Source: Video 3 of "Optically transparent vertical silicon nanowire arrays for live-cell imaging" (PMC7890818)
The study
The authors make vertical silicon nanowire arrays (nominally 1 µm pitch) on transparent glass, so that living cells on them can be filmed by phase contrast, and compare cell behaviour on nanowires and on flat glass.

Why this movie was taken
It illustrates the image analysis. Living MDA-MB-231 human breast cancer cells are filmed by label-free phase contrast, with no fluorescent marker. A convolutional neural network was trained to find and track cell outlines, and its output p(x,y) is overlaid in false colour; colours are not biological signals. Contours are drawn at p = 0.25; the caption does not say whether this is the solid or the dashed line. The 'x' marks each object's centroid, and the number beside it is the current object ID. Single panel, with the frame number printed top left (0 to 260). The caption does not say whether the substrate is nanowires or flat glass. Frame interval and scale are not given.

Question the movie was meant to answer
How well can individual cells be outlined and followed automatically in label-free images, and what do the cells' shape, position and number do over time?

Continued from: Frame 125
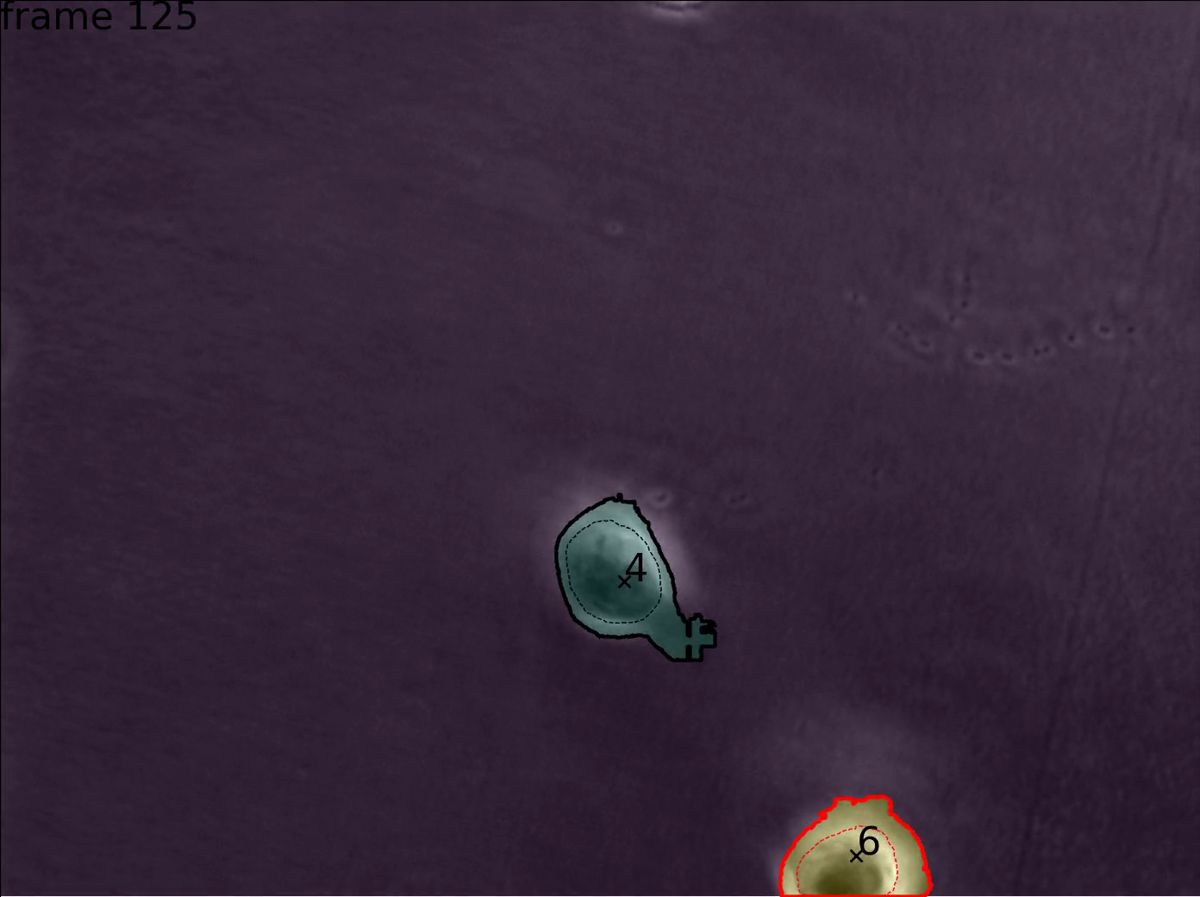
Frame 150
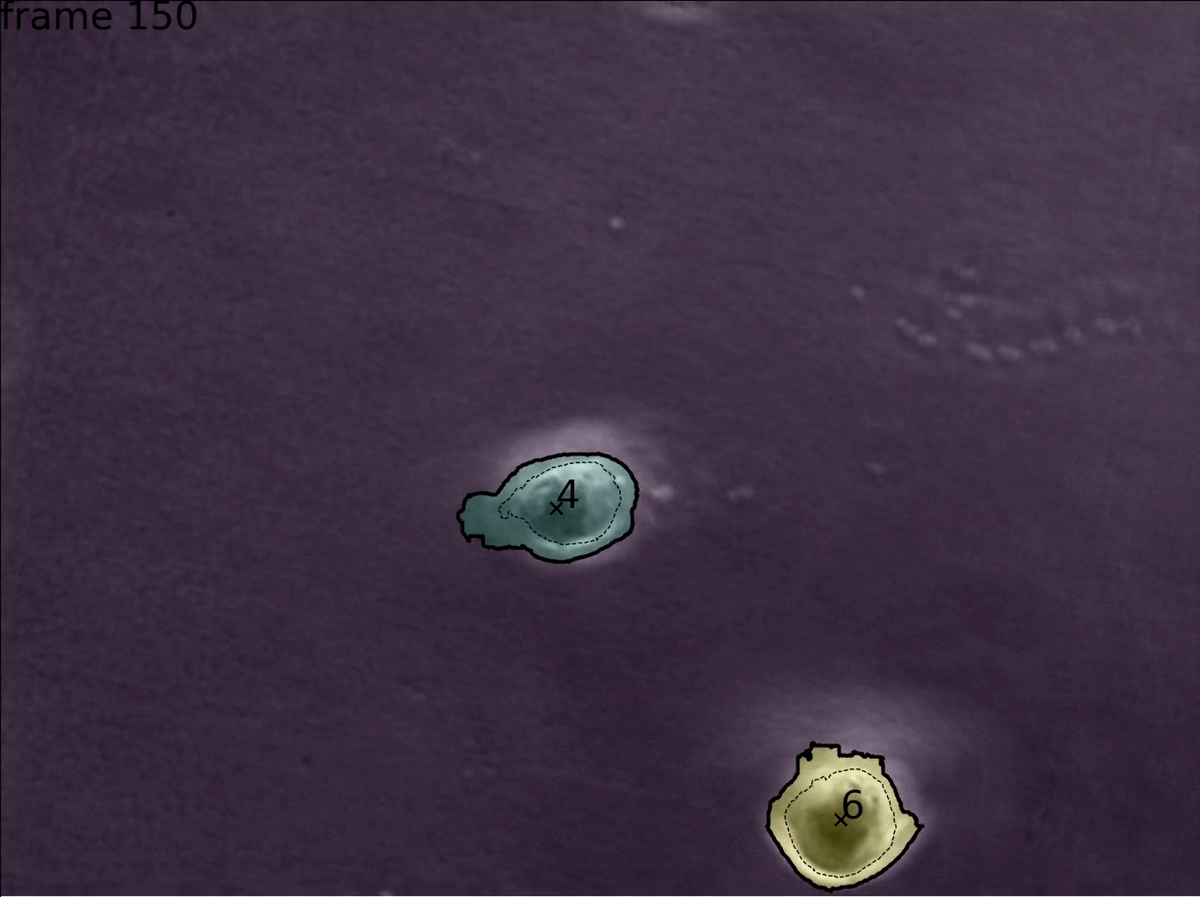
The upper cell finishes its second stretch-and-pull cycle and starts another along a new axis. Its lower-right tail goes within two intervals, by frame 127, and the body rounds up, so those adhesions have probably released, with little advance. It then protrudes at opposite ends: a hooked upper-right process and a lower one that lengthens until about 143. The lower process is lost by 146. By 150 the body has moved upward by about a third of its width, the upper-right process has been absorbed or withdrawn, and a new blunt process points left. Fast release after slower extension again fits myosin-driven recoil, with no lasting front. In other work on this line, RhoA bursts at the rear accompany tail retraction [PMC7380942], but nothing here reports RhoA.

The lower cell has reversed, its body moving upward by nearly half its diameter and wholly re-entering the field, so the front I placed beyond the edge did not hold. Most of this happens in a burst between about 132 and 136. Broad, thin lobes to the upper right are outlined on and off from 130 to 144, before and after the burst, so the body probably moved toward lamella that was already there. Their abrupt loss from the outline could be missed detection. Both IDs survive.

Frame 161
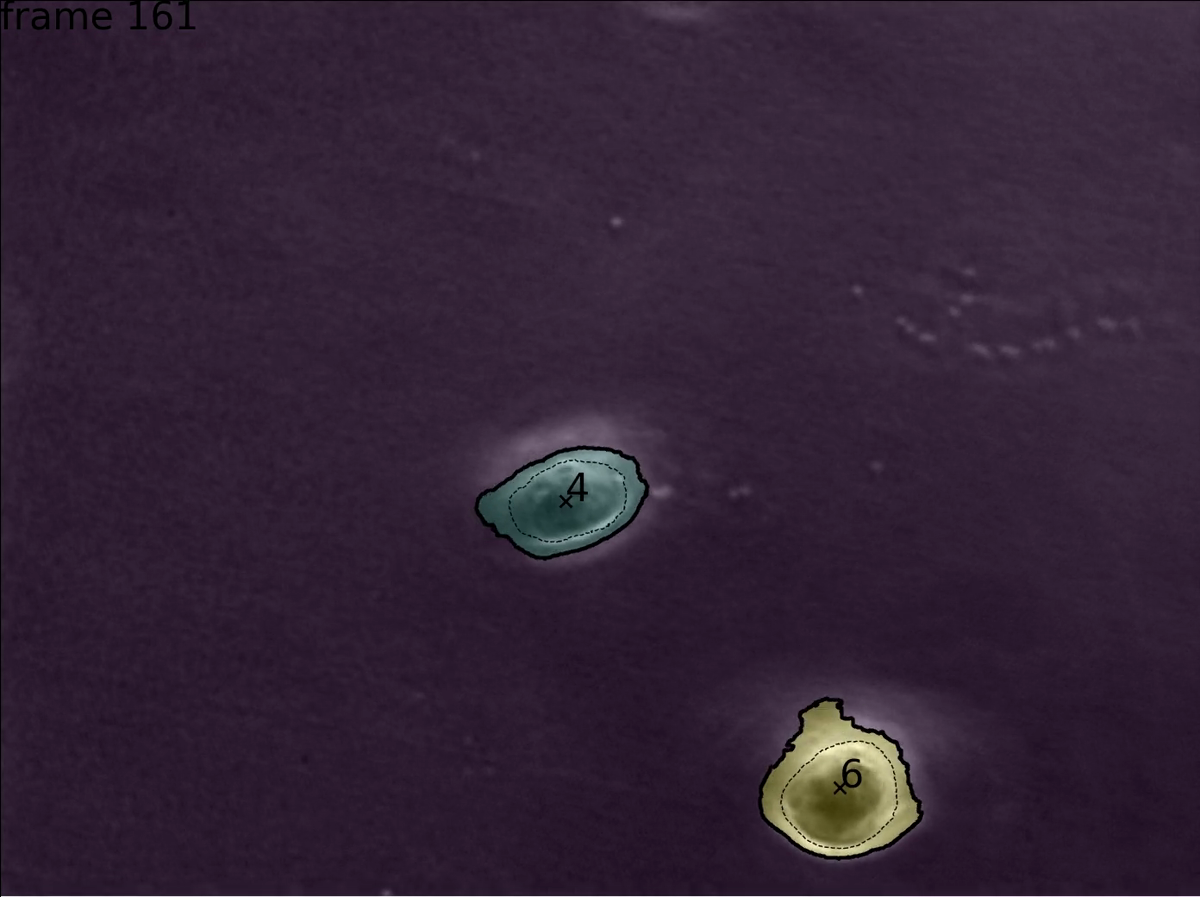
The lower cell continues its reversal in another burst rather than a steady crawl. Its body makes almost no net progress until about frame 157, then climbs roughly a quarter of its diameter by 161. At 159 a broad, thin lobe is outlined above the body. It drops out of the outline at 160 and its tip is found at nearly the same place at 161, while the body and its lower edge move up toward it. This is the sequence expected if actomyosin pulls the cell toward an adherent lamella and the rear detaches, and it strengthens the case for hidden membrane above the body. The ragged fragments outlined there earlier are probably partial detections of it, so the lobe's sudden appearance need not mark rapid protrusion.

The upper cell tests its left side again without migrating. The blunt process is gone from the outline by 152, and a short, tapered one is outlined on and off, at 154, 157, 159 and 161, at nearly the same place. Repeated protrusion at a favoured site is possible, but intermittent detection of one lasting thin process would look the same. The body holds its place beside the substrate marks. Both IDs survive.

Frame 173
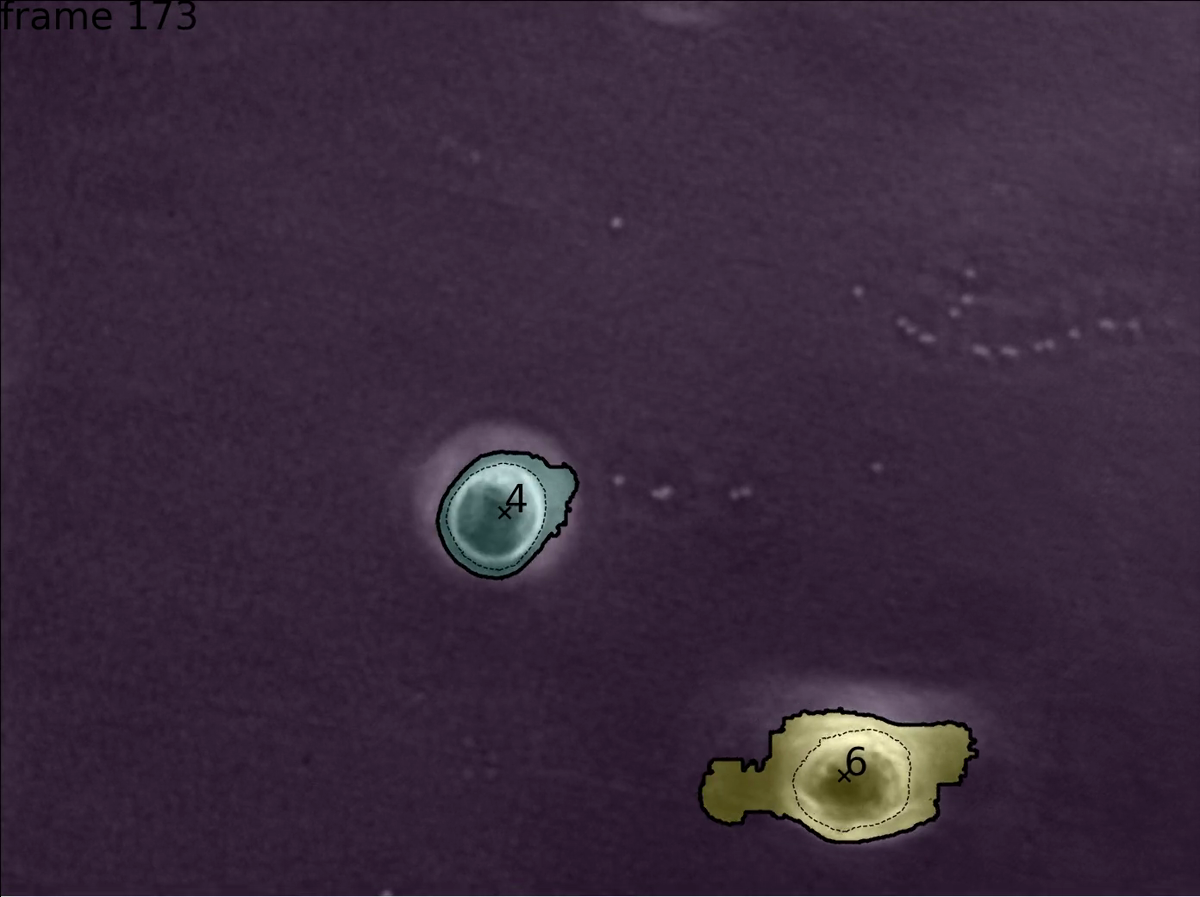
The upper cell turns its repeated leftward probing into a real migratory step, so the protrusion I described at frame 161 as a test became its front. From 161 to 172, thin membrane extends left and downward, flickering in the outline, while the body and right end stay almost fixed. Then, in the single interval from 172 to 173, the right end lets go: the body jumps left by more than half its width and rounds up, the left edge nearly holds its place, and a substrate spot appears where the rear had been. This fits myosin contraction pulling the cell onto anchored front adhesions once the rear adhesions failed. The stub on the right is probably a remnant of that rear. In other cells, partial loss of adhesion is enough to trigger ROCK-dependent rounding in interphase [PMC10165398], so recoil explains the bright, round shape better than mitotic rounding, though later frames must decide.

The lower cell's climb slows to a slight upward drift. Its upper margin flickers, and broad lobes outlined on both sides at 173 may be newly detected lamella rather than sudden spreading. Both IDs survive, even through the upper cell's jump.

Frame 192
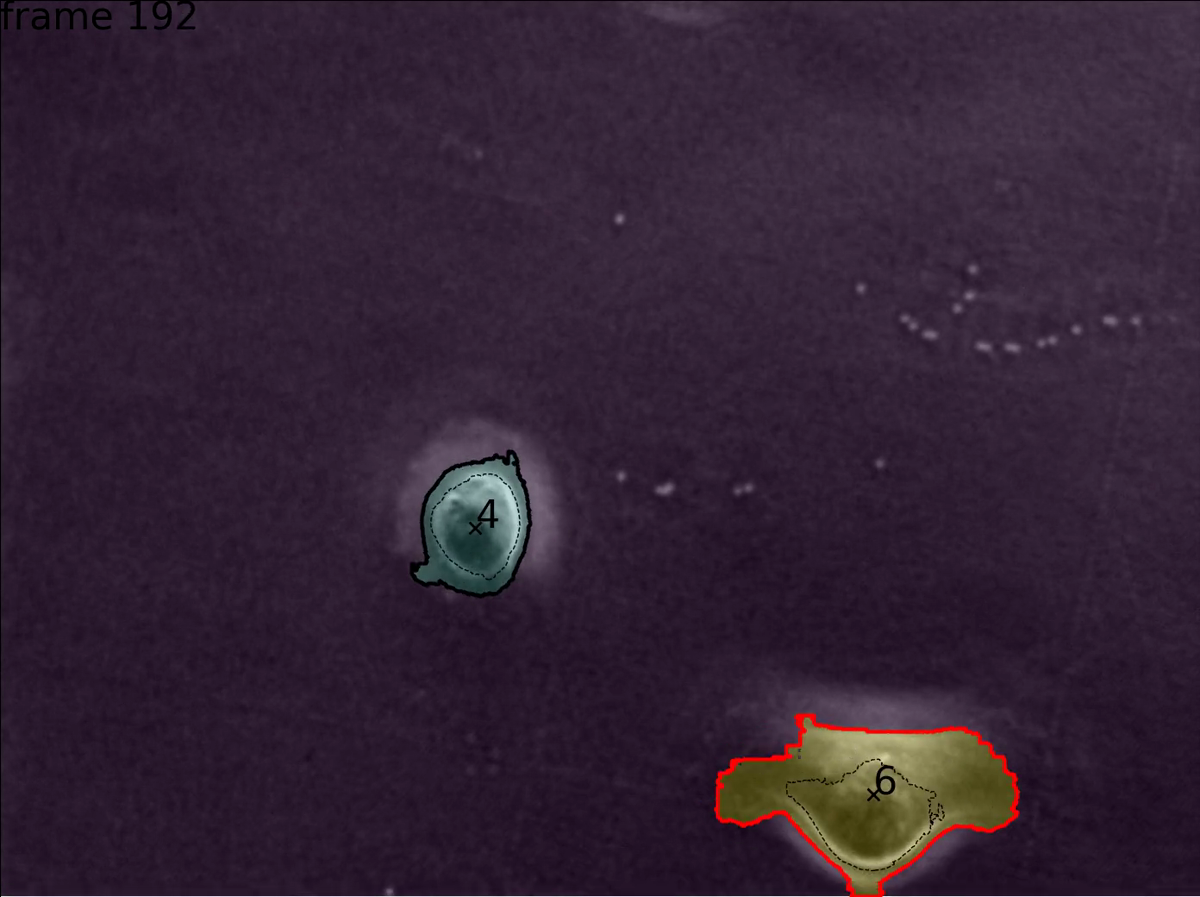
The lower cell reverses again: its body drifts upward slightly until about frame 176, then moves down by roughly two-fifths of its diameter by 192, about two-thirds of that by 182. Its upper margin stays almost in place. The tapered process below is outlined clearly only from about 185, reaching the field edge by 190, so traction from a visible lower process does not explain the start of the move. Slackening of the upper adhesions, or membrane below too thin to detect, could. The rounded body becomes a wedge between broad side lobes with concave lower edges, as expected if cortical tension spans adherent lobes. The side lobes flicker, so their full breadth at 192 is probably better detection as much as spreading. Edge contact again makes the outline incomplete.

The upper cell keeps its right stub's tip fixed against the substrate until 186 while the body eases left and downward. The stub then vanishes in one interval, by 187, without a body jump, supporting a still-adherent rear remnant that finally released or became undetectably thin. Short corners at 192 and no division further weaken mitotic rounding. Both IDs survive.

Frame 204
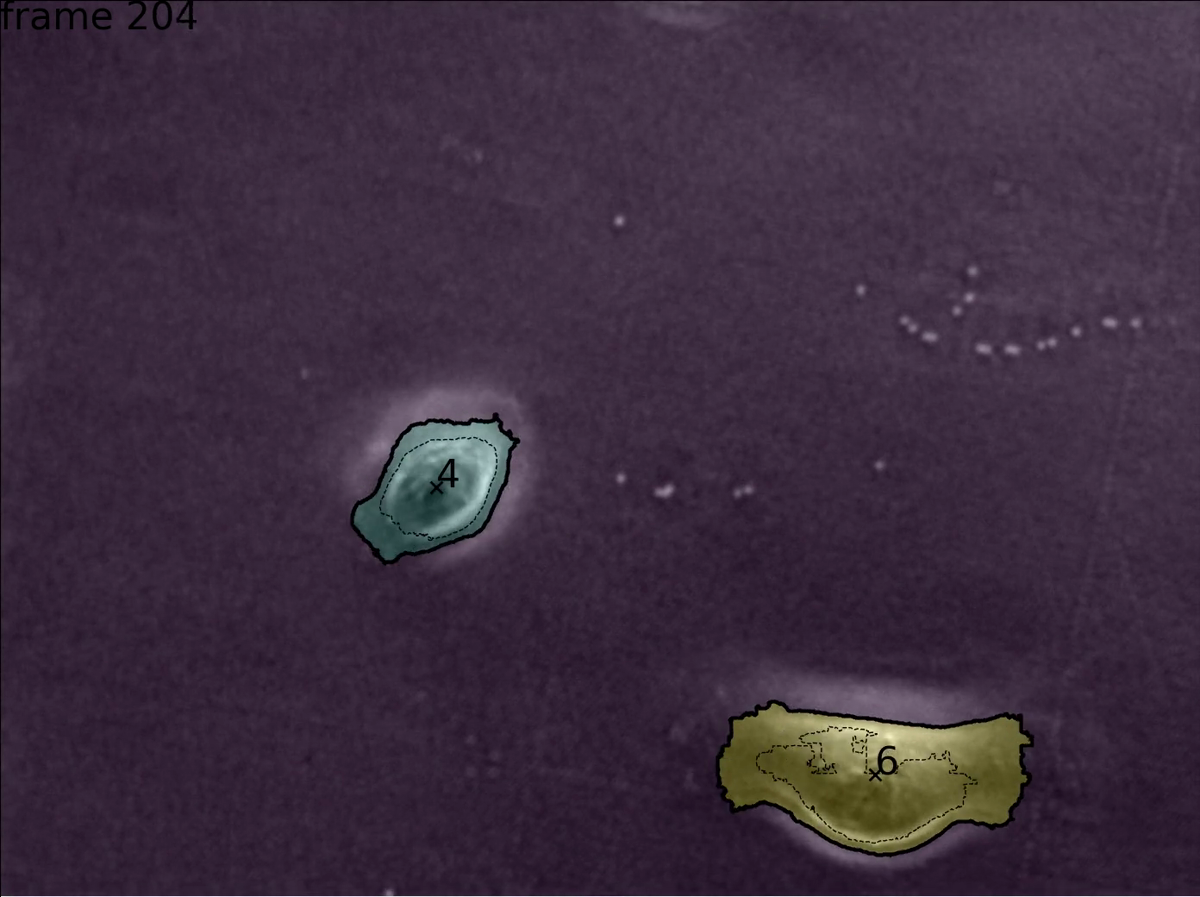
The lower cell has abandoned its downward process, which therefore never became a lasting front. The process disappears from the outline in one interval, between 194 and 195, and the wedge relaxes into a crescent as the lower edge eases slightly upward. The side lobes stay nearly fixed, and the upper edge bows slightly inward between them. This suggests a cell held taut between opposing adhesions, with no side strong enough to move it. Fast retraction of the process is likely, though missed thin membrane is possible. The filled upper-left notch is probably better detection.

The upper cell migrates about half a body width left and upward, without the long stretch and abrupt recoil of earlier steps. Lobes appear briefly at its top, then its bottom, before a blunt lobe forms at its lower left, outlined on and off from about 199 and present at 204. Weaker rear adhesion may permit this more gradual movement. That lobe points away from the upward part of the path, so it is not established as the front. Both IDs survive.

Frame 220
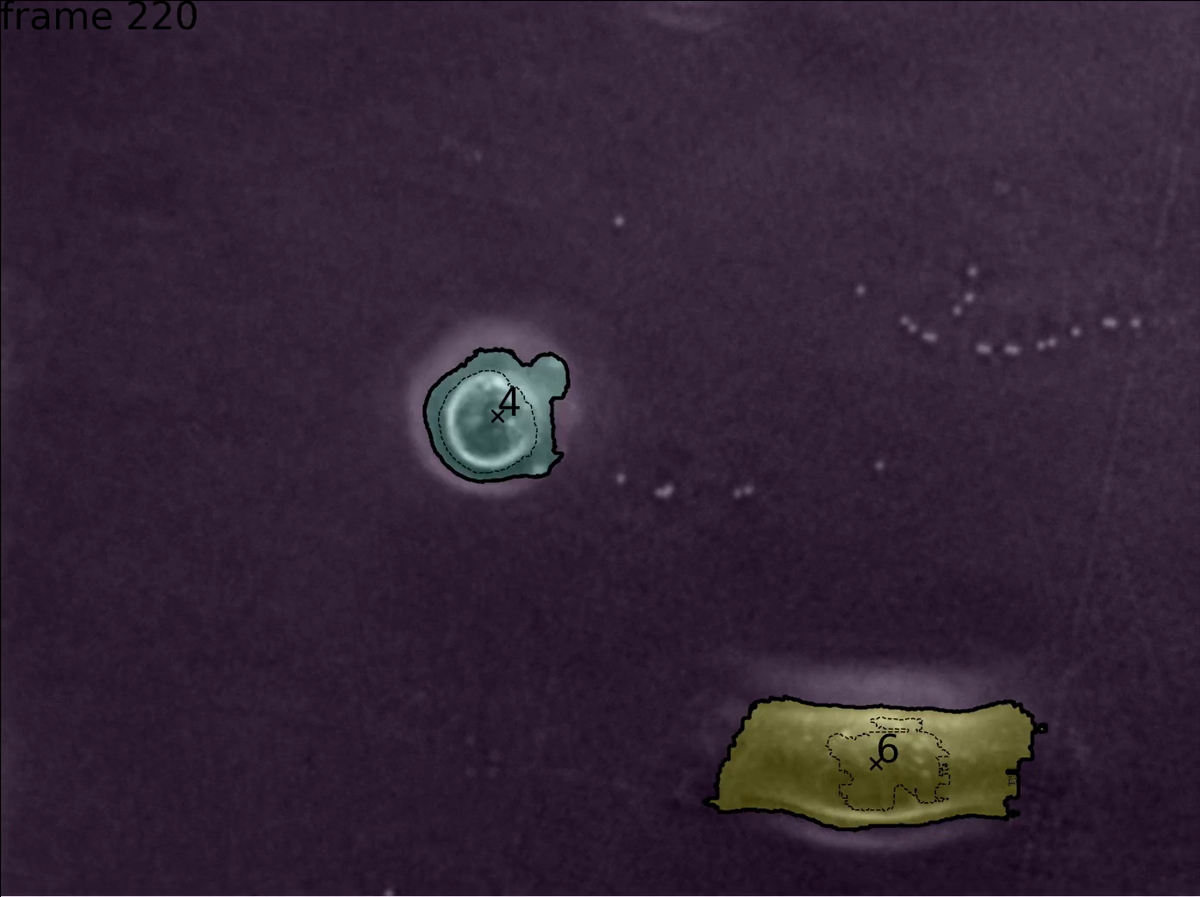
The upper cell makes another stretch-and-release step, with its front now on the right. Its lower-left lobe shrinks from 207 and is gone by 210, so that lobe was not a lasting front. From 211 it elongates, with a tapered right process that widens into a broad lobe by 217. Then its left rear pulls in abruptly, mostly in the single interval from 218 to 219. By 220 the thick body has moved right and slightly upward by about a third of its width, while the right edge holds. Myosin contraction probably broke the rear adhesions while the new front stayed anchored. The round bud and corner left on the right are probably remnants of that front, though the bud could be a bleb. Recoil again explains the rounding better than mitosis.

The lower cell flattens from a crescent into a taut band, its lower bulge rising between nearly fixed side margins. The splits into 7 and 8 at 210 and again at 212 are segmentation errors: the cell shows no rounding or cleavage furrow, and ID 6 returns in the very next frame each time.

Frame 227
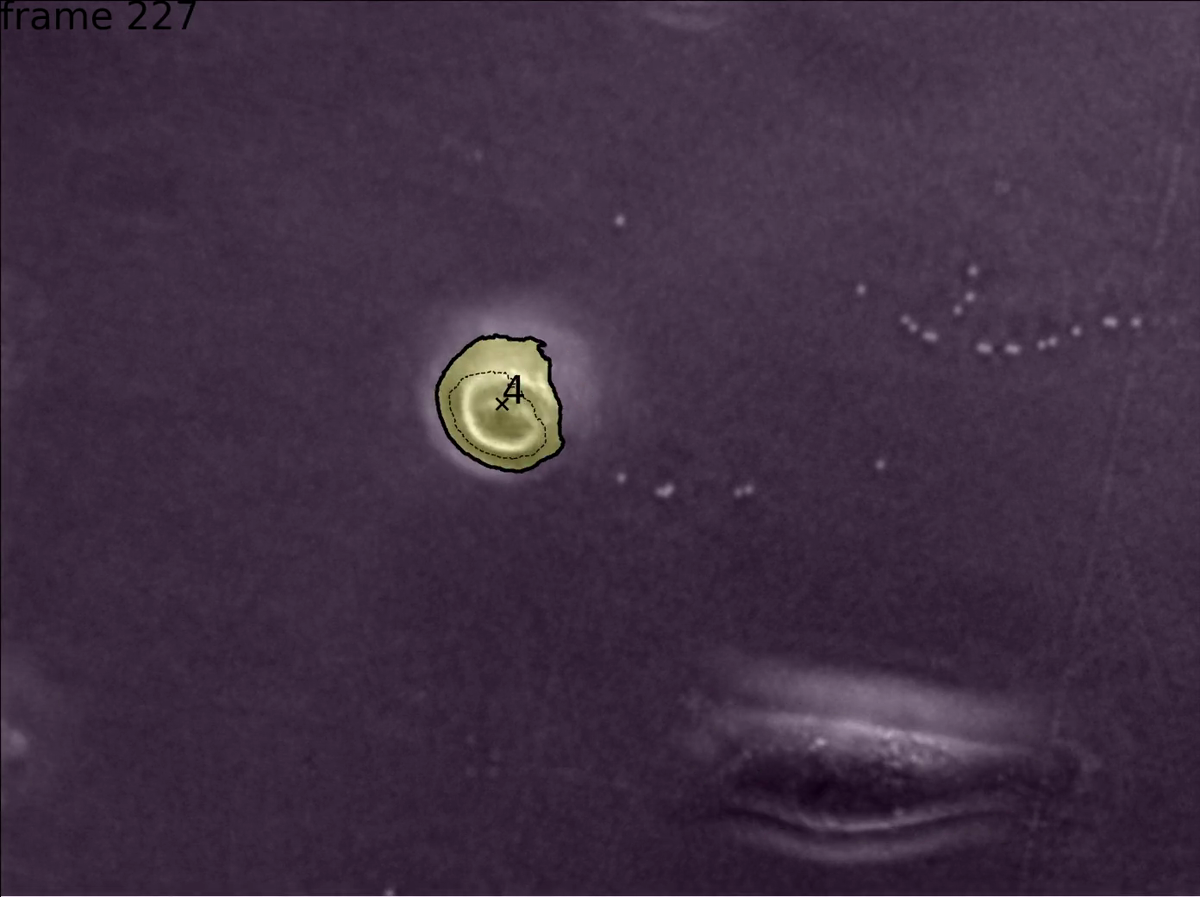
The lower cell stretches from a taut band into a tilted spindle. Its upper right shoulder sinks from frame 222, and by 224 a tapered process is outlined on the right and another at the lower left. The right one persists to 226 and widens the cell's span by about a fifth, while the lower-left one flickers. The lower edge of the body barely moves, so this fits opposing adhesive protrusions holding the body under tension rather than migration. At 227 the network loses this cell altogether, yet its thick body, halo and dark right taper remain in place: this is a detection failure, not death or detachment.

The upper cell loses its round bud by 221, quickly enough for a bleb or a recoiling remnant. It then pushes a thin lobe upward from about 224, as its body shifts only slightly right and up. It shows no division, and ID 4 survives.

A hazy bright patch at the left field edge may be another cell arriving.

